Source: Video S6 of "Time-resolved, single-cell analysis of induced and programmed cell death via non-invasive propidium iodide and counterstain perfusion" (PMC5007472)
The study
The authors grow microbes in a microfluidic chamber while continuously perfusing medium with a low dose of propidium iodide (PI) plus a second non-toxic dye, and follow the state of single cells by time-lapse microscopy.

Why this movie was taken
It belongs to the baker's yeast (Saccharomyces cerevisiae) part, on aged cells and mating cells (shmoos) after nutrient stress. Cells were pre-cultured 48 h in YPD or 0.9% NaCl (which one is not stated here), then perfused with fresh YPD containing 0.1 µM PI and 2 µM PO-PRO-1. PO-PRO-1 (blue) is a DNA dye that enters cells that have lost membrane potential or have injured membranes; PI (red) is a DNA dye that enters cells whose membrane is no longer intact. Two rows show two cell groups, each with its own clock in hours; columns are merge with phase contrast, PO-PRO-1 and PI. The methods give 30 min between yeast images. Scale bar 5 µm.

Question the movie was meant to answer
In each group of attached cells, does either dye enter, when, in which cells and where inside them, and does cell shape or internal structure change?

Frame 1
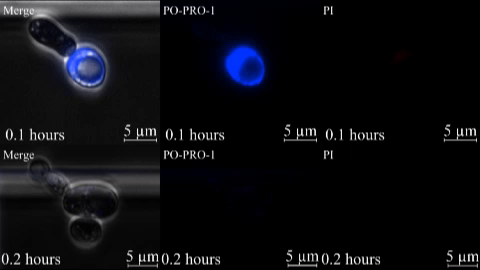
These are budding yeast cells still joined to partners. The movie was taken to show shmoos attached to aged cells, so the elongated top cell is probably a shmoo pressed against an aged partner, although a mother and bud could look similar. A healthy cell's plasma membrane, energised by the proton pump Pma1, keeps both dyes out, while the vacuole stores ions, amino acids and hydrolases behind its own membrane. After 48 h of pre-culture, fresh YPD tests which cells can resume growth and which fail. PO-PRO-1 entry reports lost membrane potential or an injured membrane, and PI entry reports that the membrane is no longer intact.

In the top pair, the rounder cell has already failed the first test: PO-PRO-1 fills its cytoplasm but is excluded from a large round compartment, almost certainly a vacuole whose membrane still holds. PI gives only a faint patch in the cytoplasm beside it, possibly the nucleus, so the membrane is probably just beginning to admit PI. The attached elongated cell stays nearly dark, so the two cytoplasms are probably separate; open continuity, as after mating fusion, should have let dye spread.

All four cells of the lower group, including the broad central one, exclude PI and show PO-PRO-1 barely above background. Their membranes are therefore still working barriers, though this alone does not show that they can grow.

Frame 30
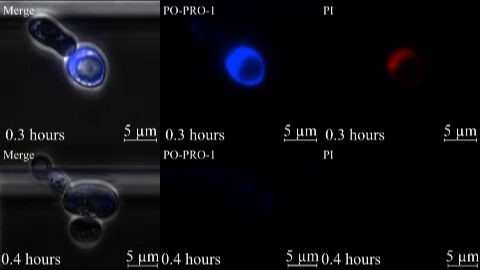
The rounder top cell is losing its last barrier: within about 0.2 h PI goes from a trace to a clear crescent, so its plasma membrane now admits the dye that an intact membrane keeps out. PI fills the thick cytoplasm on one side and a thin rim around the vacuole, much like PO-PRO-1, which weakens my earlier guess that the first patch was the nucleus. Both dyes also bind RNA, so ribosome-rich cytoplasm probably gives much of this signal. The vacuole still excludes them and keeps its round outline, so its membrane has outlasted the plasma membrane.

The elongated partner still excludes PI but shows slightly more PO-PRO-1, clearest at its far end. Its own potential may be weakening, or a little dye may pass from the dying neighbour. The pattern does not separate these routes, because glow from the brightly stained neighbour masks faint signal at the junction.

The broad cell of the lower group also gains a little PO-PRO-1 without PI, and the small cell joined to it perhaps does too, possibly an early loss of potential. No cell visibly changes shape.

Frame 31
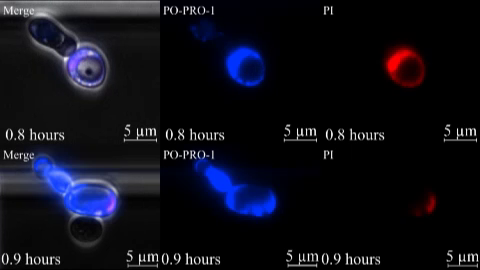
Three of the four lower cells lose their barrier to PO-PRO-1 within one 0.5 h interval: the broad cell, the small cell joined to it and the round cell beyond. The broad cell's earlier faint gain now looks like a real warning. The fourth attached cell still excludes both dyes, so attachment alone does not spread the failure. The chain may share cytoplasm or age and stress history; the sampling is too coarse to order the three.

Only the broad cell admits PI, in patches concentrated at its end away from the chain, so its membrane has gone beyond the PO-PRO-1 stage. Its interior turns from dark and granular to paler, with a large oval, dye-poor compartment, probably a vacuole, pressing stained cytoplasm outward. Solute loss may contribute, and the cell also looks slightly shorter, as a drop in turgor would produce, although its changed contrast makes the outline harder to compare.

In the rounder top cell, PI strengthens around the still-excluding vacuole, where a dark body appears, perhaps condensed contents. Its partner gains a little more PO-PRO-1 at the far end but no PI, supporting gradual weakening of its own membrane.

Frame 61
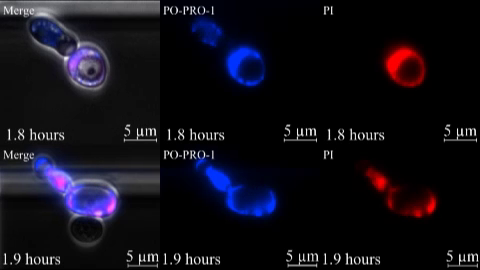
The three failing lower cells now pass from the PO-PRO-1 stage to PI entry one after another along the chain. In the broad cell, PI spreads by 1.4 h from the far end around the rim. The joined small cell is then only faintly stained but bright by 1.9 h, when the round cell beyond shows a trace. This order could reflect shared cytoplasm or different membrane resilience. The small cell's compact PI peak may be its nucleus. In the broad cell, PO-PRO-1 retreats toward the rim as PI rises, perhaps because PI competes for nucleic acids or cytoplasm is lost; the dye-poor compartment persists. The fourth cell still excludes both dyes.

In the rounder top cell, PI brightens further, yet the dark body changes position inside the vacuole, so it is probably a loose granule, perhaps polyphosphate, in fluid behind a still-holding membrane. Its partner gains patchy PO-PRO-1 without PI, consistent with slow weakening short of rupture.

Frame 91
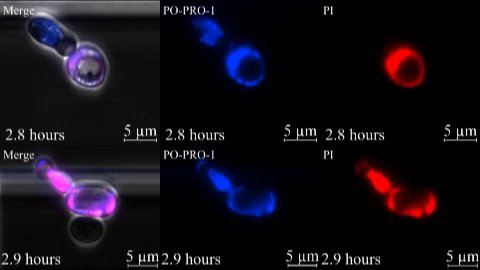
The three failing lower cells become still more open to PI, with the largest gain in the small joined cell, where PI fills nearly the whole cell by 2.4 h and hides the earlier possible nuclear peak. The round cell beyond gains only a weak ring around a dye-poor centre, probably a vacuole. PO-PRO-1 dims in all three as PI rises. Because the small cell keeps strong PI, cytoplasm loss is a poor explanation there; PI probably displaces PO-PRO-1 from nucleic acids or quenches it, as is thought to happen between SYTO 9 and PI in yeast (PMC12157429), although bleaching could add to it. In the broad cell, a small body within the dye-poor compartment changes position, suggesting a fluid vacuole. The fourth cell excludes both dyes and barely changes in size, its cross-section gaining only about 5%.

In the rounder top cell, PI has levelled off, and the loose granule moves to the vacuole's edge. Its partner gains PO-PRO-1 but not PI. A round, dye-free compartment, probably a vacuole, occupies its junction end.

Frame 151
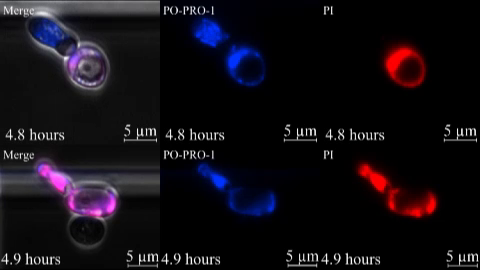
The round cell at the chain's end now fails abruptly. After holding a weak PI ring until 3.9 h, it becomes bright and filled by 4.4 h, and PO-PRO-1 rises too. Both dyes now occupy its formerly dye-poor centre, so its vacuole probably broke or collapsed as the plasma membrane opened wide, although a shift of contents through the focal plane could look similar. PI entry has thus completed its spread along the chain.

In the small middle cell, stained contents pull back from the broad cell by 4.4 h, leaving a dye-poor gap within the cell outline at the junction. The protoplast may be shrinking inside its rigid wall, or a vacuole may be displacing cytoplasm. The fourth cell, while still excluding both dyes, has begun to enlarge: it gains about 7% in diameter between 2.9 and 4.9 h. Such slow, dye-free expansion is more likely growth than damage, since its membrane still holds.

In the rounder top cell, PI holds steady while PO-PRO-1 slowly fades; the granule keeps moving inside a vacuole that still excludes dye. Its partner's PO-PRO-1 becomes fuller without PI, so it remains at the intermediate stage after nearly five hours.

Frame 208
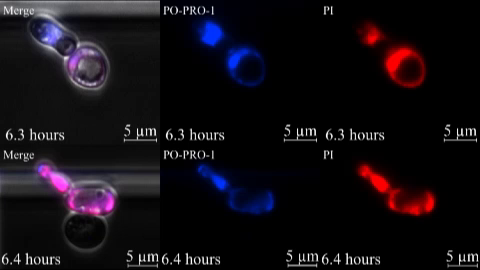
The elongated top cell now loses its last barrier after more than five hours at the PO-PRO-1 stage. PO-PRO-1 stays patchy until 5.3 h, then becomes bright and compact at 5.8 h with only a trace of PI; by 6.3 h PI is clear, strongest in the mid-cell. A membrane that weakened slowly thus gave way within about an hour. Stained cytoplasm also draws back from the far end, where a dark, dye-poor area appears, perhaps another vacuole or shrinking cytoplasm. The round junction compartment still excludes both dyes, so its membrane probably holds, as the neighbour's vacuole does. In that neighbour the granule drops out of view at 5.3 h and returns at 5.8 h, so it still drifts through the vacuole.

The fourth lower cell does the opposite: its slow enlargement accelerates, adding roughly a fifth in diameter, mostly after 5.4 h, while it excludes both dyes. It has probably returned to rapid growth in YPD after a slow start, although osmotic swelling is possible and no bud is visible. Its three dead neighbours change little.

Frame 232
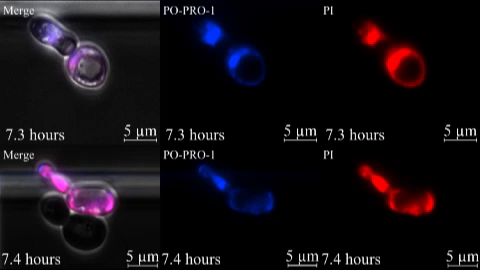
The fourth lower cell now appears to re-enter division. It first widens further, from about 6.9 to 7.4 µm across by 6.9 h, when a small blurred bump shows on its flank near the dead broad cell. By 7.4 h a rounded body about three-quarters of its diameter sits there, and the cell itself has stopped widening. Expansion that stops as a bump enlarges is what budding predicts, because Cdc42-polarised secretion then sends new membrane and wall to the bud, so growth now looks likelier than osmotic swelling. The pace is a problem, however: the body would need to add about 60 fL in half an hour, whereas the fastest budding cells weighed singly gained 1.6 pg per minute (PMC9217925), roughly 45 fL in that time. Part of the bud may have been hidden out of focus, or a neighbouring cell may have moved in. Both bodies exclude both dyes, so their barriers hold beside three dead cells, and low-dose dye has not prevented growth.

In the elongated top cell, PI rises further by 6.8 h, mainly in the compact mid-cell cytoplasm, then levels off. Its junction compartment still excludes dye but looks less sharply round, perhaps from vacuole deformation. The other dead cells change little.

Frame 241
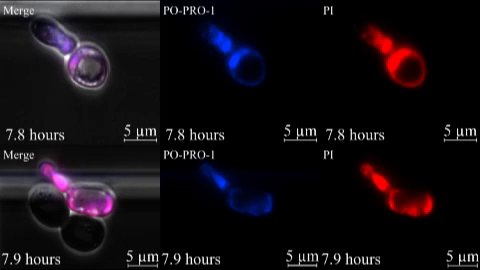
The elongated top cell now loses the compartment at its junction end. By 7.8 h both dyes occupy this formerly dye-free region, and PI is strongest there, while the compact mid-cell mass spreads into a patchy band. Its vacuole has probably ruptured or collapsed about 1.5 h after clear PI entry, letting stained cytoplasm fill the space; a vacuole shifting out of focus is possible. The outer shape holds because the wall outlasts the membranes. The rounder neighbour's vacuole still excludes both dyes, so plasma membrane failure does not set a fixed time for vacuole failure.

In the lower group, the suspected bud now matches the suspected mother in diameter, while the latter stays the same size. Directed bud growth fits that pattern, and the body enlarges away from a fixed point of contact, as a bud would. But doubling its volume in half an hour, about 70 fL, exceeds the fastest growth measured in single budding cells (PMC9217925), so a cell moving in or coming into focus remains a serious alternative. Both bodies still exclude both dyes. In the dead chain, both dyes fade in the end cell, PI by roughly a quarter, which suggests that stained contents are leaking or breaking down there, or that the pressing neighbour has tilted the cell out of focus.

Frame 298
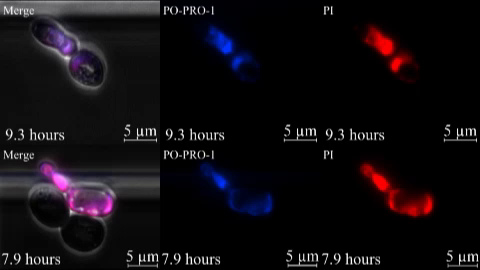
The rounder top cell finally loses its vacuole as an intact compartment, about eight hours after its plasma membrane first admitted PI. Within one 0.5 h interval, by 8.3 h, the sharp vacuole outline gives way to a dark interior with irregular debris, and both dyes faintly fill the former vacuole space, as expected if cytoplasm mixes with vacuole contents. The cell body shrinks at the same time by about 13% in diameter. The vacuole had probably kept pressure on the elastic wall, which recoiled when it ruptured. The shrinkage is uneven, however: along one flank a pale crescent fills the space almost to the old outline, so there the body has probably pulled away from wall left behind. A focus shift is less likely because the smaller outline persists.

The dye in the vacuole space is largely gone by 8.8 h, and the peripheral cytoplasm fades too, with PI nearly gone from the far rim, while a compact signal remains beside the junction. Total PI in the cell roughly halves. Released vacuolar nucleases, such as the RNase Rny1 (PMC12152620), could be digesting RNA there, or cytoplasm may be leaking out; the remaining signal may include nuclear DNA.

The partner's stained contents become somewhat fuller after its own vacuole failure. The lower group's clock stays at 7.9 h, so its stillness says nothing about continued growth.

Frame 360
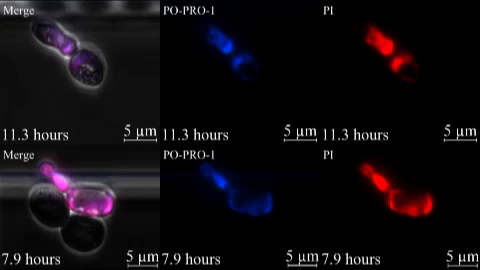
Both top cells have now settled into a nearly stable dead state. The rounder cell keeps its reduced body for two more hours, so the shrinkage at vacuole failure was a single step, as expected from a sudden loss of pressure, rather than the start of a slow collapse. The pale crescent along one flank also persists, consistent with an empty pocket of wall. Its PI stays concentrated beside the junction, spreading slightly into a softer crescent, and the far rim remains faint. Continuing nuclease digestion should have kept erasing this signal. Either the enzymes were soon spent or diluted, or the remaining nucleic acid is protected, perhaps in chromatin or aggregated cytoplasm; rapid leakage at rupture now seems at least as plausible for the earlier fading.

The debris in the former vacuole space shifts little, unlike the once-mobile granule, so it may be trapped in coagulated contents. The partner also holds its shape and PI, with at most slight PO-PRO-1 fading. Neither cell regains a barrier. The lower group's clock remains stopped at 7.9 h.

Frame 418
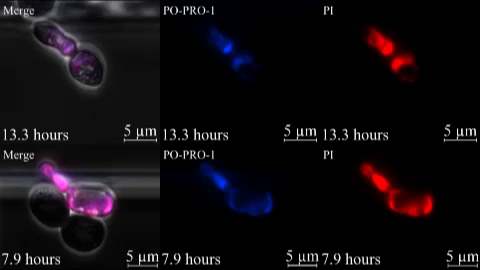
The elongated top cell is dead but still changing chemically. Between 11.3 and 13.3 h its PO-PRO-1 fades by about 30% along the body, while a compact spot near the junction stays bright, partly because it is too bright for the display to show all of its loss. PI thins by about a fifth in the body. The body is probably losing dye-binding material, perhaps as RNA is degraded by nucleases freed from the ruptured vacuole or leaks through the open membrane; bleaching or displacement by PI could explain why PO-PRO-1 falls further. The spot may hold nuclear DNA or dense aggregated cytoplasm.

In the rounder cell the two dyes part ways: PO-PRO-1 beside the junction keeps falling, while PI holds there, extends along the flank and creeps into the former vacuole space. Nucleic acid loss cannot explain opposite changes, so PI replacing PO-PRO-1, or faster PO-PRO-1 bleaching, probably contributes in this cell. Its debris and reduced body otherwise stay the same.

By 13.3 h another cell lies against the elongated cell's far end without evident dye. Blurred bodies have been passing there since about 10.8 h, so this cell was probably carried by flow.  The lower group's clock remains stopped.

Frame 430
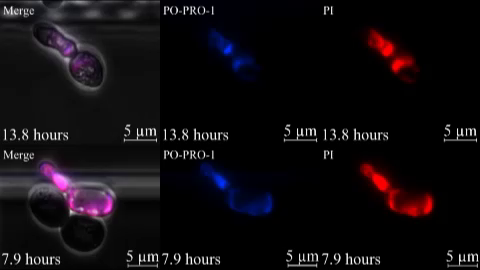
The two dead top cells barely change over this half hour, apart from a slow continued loss of bound dye in the elongated one. There, PI thins slightly along the body while the junction end stays bright, so the two now look like separate masses with a dimmer zone between them. PO-PRO-1 already showed this pattern, so the body is probably losing nucleic acid through degradation or leakage, while the junction mass is denser or better protected, though the pair also shifts slightly and a small focus change could sharpen the contrast. In the rounder cell, PI creeps a little further into the former vacuole space while PO-PRO-1 beside the junction falls slightly. No membrane divides these spaces any longer, so dye and loosened nucleic acid can probably redistribute slowly between them. The debris and outline persist.

The cell that lay against the elongated cell's far end has drawn away, so its contact was brief and probably reflected movement by flow or crowding rather than local growth. The dead pair stays joined and in place, held by its walls. The lower group's clock is still stopped.

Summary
Yeast plasma membranes keep both dyes out while energised and intact, vacuoles have a separate membrane, and the wall holds cell shape. After nutrient stress, these layers failed in sequence, at very different rates in attached cells.

The rounder top cell already held PO-PRO-1 at 0.1 h and clearly admitted PI by 0.3 h, yet its vacuole excluded dye until about 8.3 h, when it apparently ruptured, dye briefly filled its space and the cell body shrank by about 13%. Its elongated partner, probably a shmoo, gained PO-PRO-1 gradually, admitted clear PI only by 6.3 h and apparently lost its junction vacuole by 7.8 h. Staining later thinned, especially PO-PRO-1.

In the lower group, three cells showed clear PO-PRO-1 by 0.9 h. PI followed along the chain: the broad cell by 0.9 h, the small middle cell clearly by 1.9 h and the end cell strongly by 4.4 h. The fourth excluded both dyes, enlarged slowly from about 3 h and quickly from 5.4 to 6.9 h, and possibly budded by 7.4 h. This group's record stops at 7.9 h.

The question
The movie answers this clearly for dye entry and partly for structure. Both dyes enter both top cells and three of four lower cells; the fourth lower cell and its suspected bud exclude both through 7.9 h. PO-PRO-1 precedes PI wherever onset is resolved (0.4, 0.9, 1.9 and 6.3 h frames); the rounder top cell was stained from the start. Dyes first occupy cytoplasm and spare probable vacuoles, then redistribute when some vacuoles fail (4.4, 7.8 and 8.3 h). The rounder cell shrinks, the broad cell shortens by about a tenth and the fourth lower cell enlarges, while other outlines change little. The authors propose that a shmoo dies after an aged mating partner; the top pair fits that order, but one pair cannot show cause. PO-PRO-1 alone is not a verdict either: the study's Video S7 is presented as recovery after PO-PRO-1 uptake. Without nuclear or vacuolar markers, compartment identity, mating status and cause of death remain uncertain.

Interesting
1. Vacuoles outlast plasma membranes, by about eight hours in the rounder cell but about 1.5 h in its partner. A dying aged cell in the study's Video S4 likewise has PI around a round compartment that keeps its own dye. The vacuolar membrane may resist the initial injury, with its later rupture releasing hydrolases. I am fairly confident of the delay, less so of rupture. Vph1-GFP with a vacuolar lumen dye, comparing wild type with *pep4* mutants, would test both.

2. PI entry travels along the lower chain, while the fourth attached cell survives. Open cytoplasmic connections or differing age could explain this; confidence is low with one group. Photobleaching a cytoplasmic GFP would test continuity, and bud-scar staining would estimate age.

3. The surviving cell grows beside dead cells, then stops widening as a bump on its flank becomes a body of its own size within an hour. That is budding in pattern but faster than single budding cells have been measured to grow (PMC9217925), so part may have come into focus or another cell may have moved in. Growth may have been helped by released nutrients. Enlargement is clear, budding is moderately likely and feeding is speculative. Septin-GFP with z-stacks would verify budding; comparing isolated survivors under different flow rates would test feeding.

